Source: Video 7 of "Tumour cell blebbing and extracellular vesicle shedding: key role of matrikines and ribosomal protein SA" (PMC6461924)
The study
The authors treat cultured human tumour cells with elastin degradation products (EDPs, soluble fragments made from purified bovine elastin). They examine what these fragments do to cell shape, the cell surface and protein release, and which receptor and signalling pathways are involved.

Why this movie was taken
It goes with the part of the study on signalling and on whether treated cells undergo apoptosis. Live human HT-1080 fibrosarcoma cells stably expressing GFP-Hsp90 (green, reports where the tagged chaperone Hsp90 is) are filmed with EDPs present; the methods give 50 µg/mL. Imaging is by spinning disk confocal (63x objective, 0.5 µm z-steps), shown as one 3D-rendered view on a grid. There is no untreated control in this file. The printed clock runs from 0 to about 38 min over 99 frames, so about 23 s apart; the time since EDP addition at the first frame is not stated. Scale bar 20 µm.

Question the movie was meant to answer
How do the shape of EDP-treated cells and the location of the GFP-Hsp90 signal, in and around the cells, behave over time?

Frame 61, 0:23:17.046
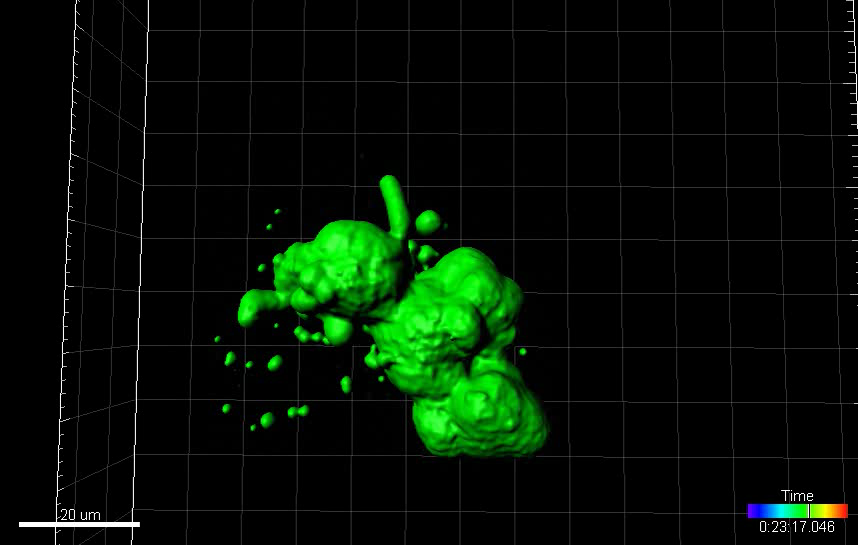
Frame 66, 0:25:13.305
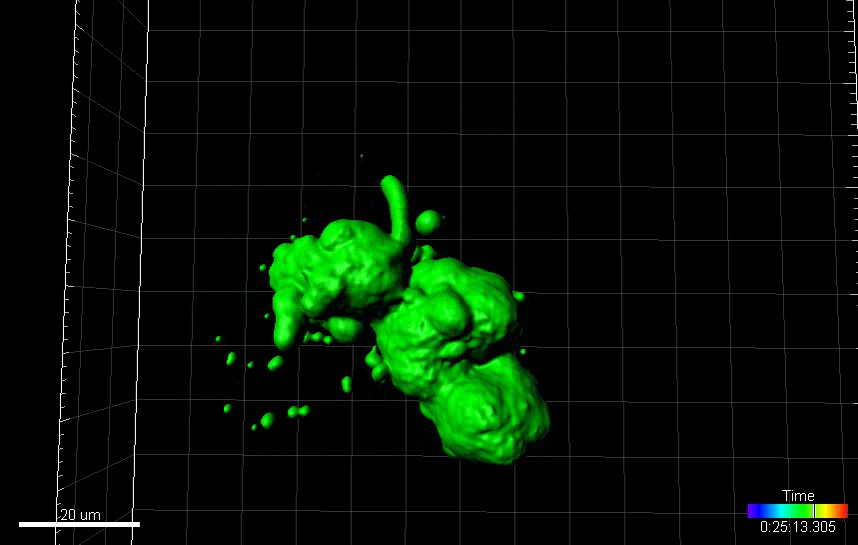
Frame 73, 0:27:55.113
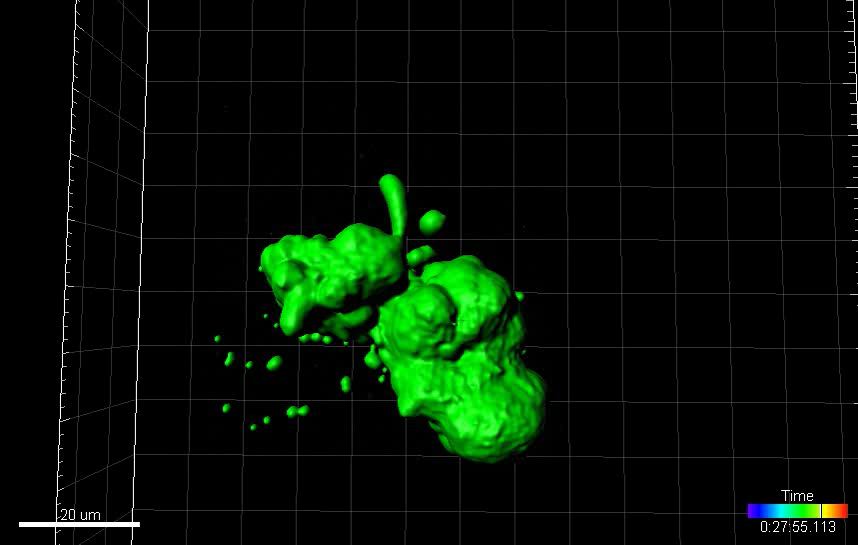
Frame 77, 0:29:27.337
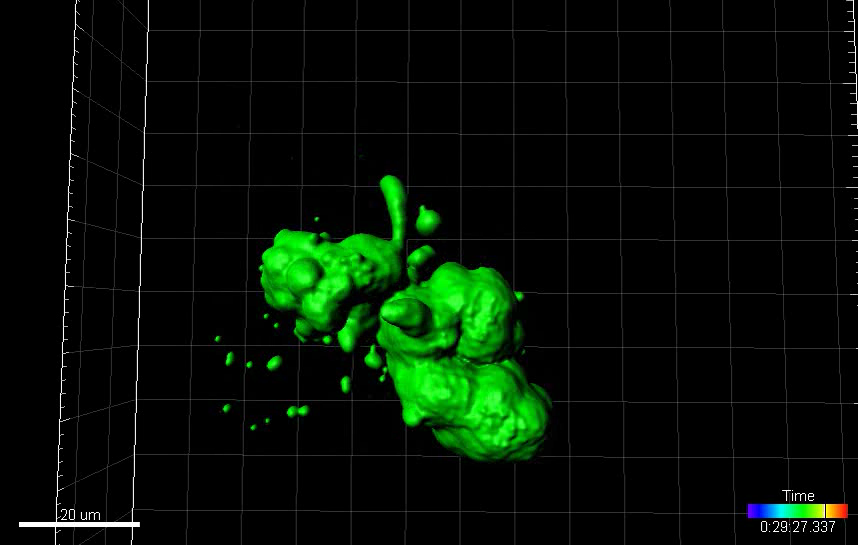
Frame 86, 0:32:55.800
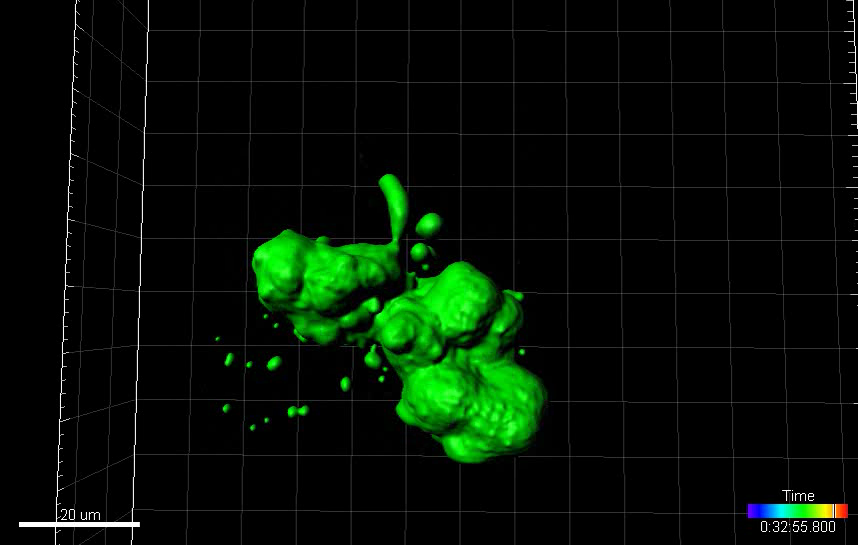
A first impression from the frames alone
Middle cell appears to leave a new fixed Hsp90 body behind as it draws back. Seen: from about 21:44 the middle cell carries a small knob at this edge. At 27:55 the knob still touches the cell. By 29:04 the cell edge has moved inward and a teardrop body, with its point toward the cells, stands alone where the knob was. It stays there to 37:57, about nine minutes, with small specks beside it. The running notes reported no clear new body, so this is the best filmed case of an Hsp90-containing body being left outside a cell. Known: retracting cells can leave adhesive remnants or migrasome-like bodies on retraction fibres. Inference: the body was anchored and left by withdrawal rather than ejected by a bleb, and the older fixed bodies may have formed the same way. A thread below the rendering threshold could still join it to the cell.

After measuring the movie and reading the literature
"New" Hsp90 body was there well before
A small Hsp90-containing blob that seems to be left behind by a tumour cell at about 28 minutes already sits in the same place, with the same shape, by about 7 to 12 minutes, so the film shows the cell uncovering it and not making it.

The missing evidence first: whether this body is cut off from the cell, stuck to the dish, or formed by retraction cannot be tested here, because only one surface render exists. What can be tested is when it appeared, and that test goes against the finding.

The first reader saw a knob on the middle tumour cell from about 22 minutes and a lone teardrop at 29 minutes, and read it as a new Hsp90 body left by withdrawal. The end state is real: by frames 77-88 the cell edge has drawn back 6-16 pixels, roughly 1-2.5 micrometres, and a teardrop about 2.8 micrometres across stands alone.

The birth is not. At frames 31 and 32, near 11:35-12:00, the same teardrop with the same neck is already on view, overlapping its frame-80 shape by 0.95 and 0.90. Its outer half sits on the same pixels in 24 of 27 frames from 17 to 43. Of 168 control windows on other cell edges, none was as stable up to frame 56. Cell and blebs cover and uncover it in between. The neighbouring speck is also early.

Several results limit this. Only 3 of the first 11 frames pass the overlap test, so presence from the very start is likely but not shown. At frames 31-32 the gap to the cell is narrow and closes below threshold 50, so a fine thread remains possible. The outline vanishes at frame 45 and partly at 54-55 and returns in place; rendering or merging may explain this, but it is unresolved. At frame 29 the surface alone drops out while grey voxels remain, as another body does at 81-82.

The origin before filming is inference. The likeliest is retraction, because the paper says of this movie that annexin-5-binding vesicles "correspond to the released GFP-Hsp90 vesicles after cell retraction (Fig. 3f; video 7)"; Fig. 3f prints this cluster and S Fig. 2 shows specks on the dish. Related remnants are migrasomes and the ROCK1-dependent footprints of apoptotic cells. Four other movies, viewed at 7-8 frames each, showed no comparable event, which proves little.

So the specific claim fails, the general idea is already the authors', and what is left is one body that blebs passed over without removing. Interest is low.

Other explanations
1) First reader's account, deposited new at about 28-29 min. About 0.02. Its needed test is absence of the body before withdrawal; that test came out against it.
2) A fixed foot or knob still joined to the cell by a thin thread. About 0.25; overlaps with the best explanation, which concerns place and time only. For: neck points to the cells; isolation at 31-32 needs threshold 50-60. Against: at 77-88 it is isolated at thresholds of about 10-25; at frame 29 only the body's surface drops out, suggesting a separate object (inference). A thread below the render threshold cannot be tested here.
3) Lost and re-deposited at the same place around 45 and 54-55. About 0.04. For: it is really absent from the render with no grey residue. Against: it returns within one or two 23 s frames to the same pixels and shape; render filtering or merging with a bleb surface is simpler but not proved.
4) Ejected bleb that landed during the film. Under 0.03: no arrival seen. Before filming, not judgeable.

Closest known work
PMC6461924 (source, opened) is nearest: same movie, Hsp90 vesicles released after retraction. Differs only in not following one body.
PMC12528690 (opened, passages): apoptotic retraction leaves anchored membrane footprints that round into vesicles about 2 um across, annexin-A5-positive, ROCK1-dependent. Similar geometry and size; requires apoptosis, which the source excludes by caspase-3.
PMC11473597 (opened, passages): migrasomes about 2 um on retraction fibres, forming over hours. No fibre or marker here.
PMC11081009 (opened, passages): migrasomes stay open to the cell until the fibre detaches; bears on the thread rival.
PMC4484459 (search abstract only): large oncosomes 1-10 um shed from blebs.
Left as new: nothing beyond a single-case remark that this body is not removed by blebs passing over it.

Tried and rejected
Isolation at thresholds 15-120: early isolation (31-32) appears at 60 and 90, not at 40 or below. Centroid tracking fails before frame 31 because body and cell overlap in projection; replaced by outer-outline and shape-overlap tests with four and then 168 control windows. Claim "present from frame 1" tried and weakened: 3 of 11 early frames pass. Frame duplication and drift rejected. Searches for HT-1080 footprints and bleb remnants gave nothing closer.

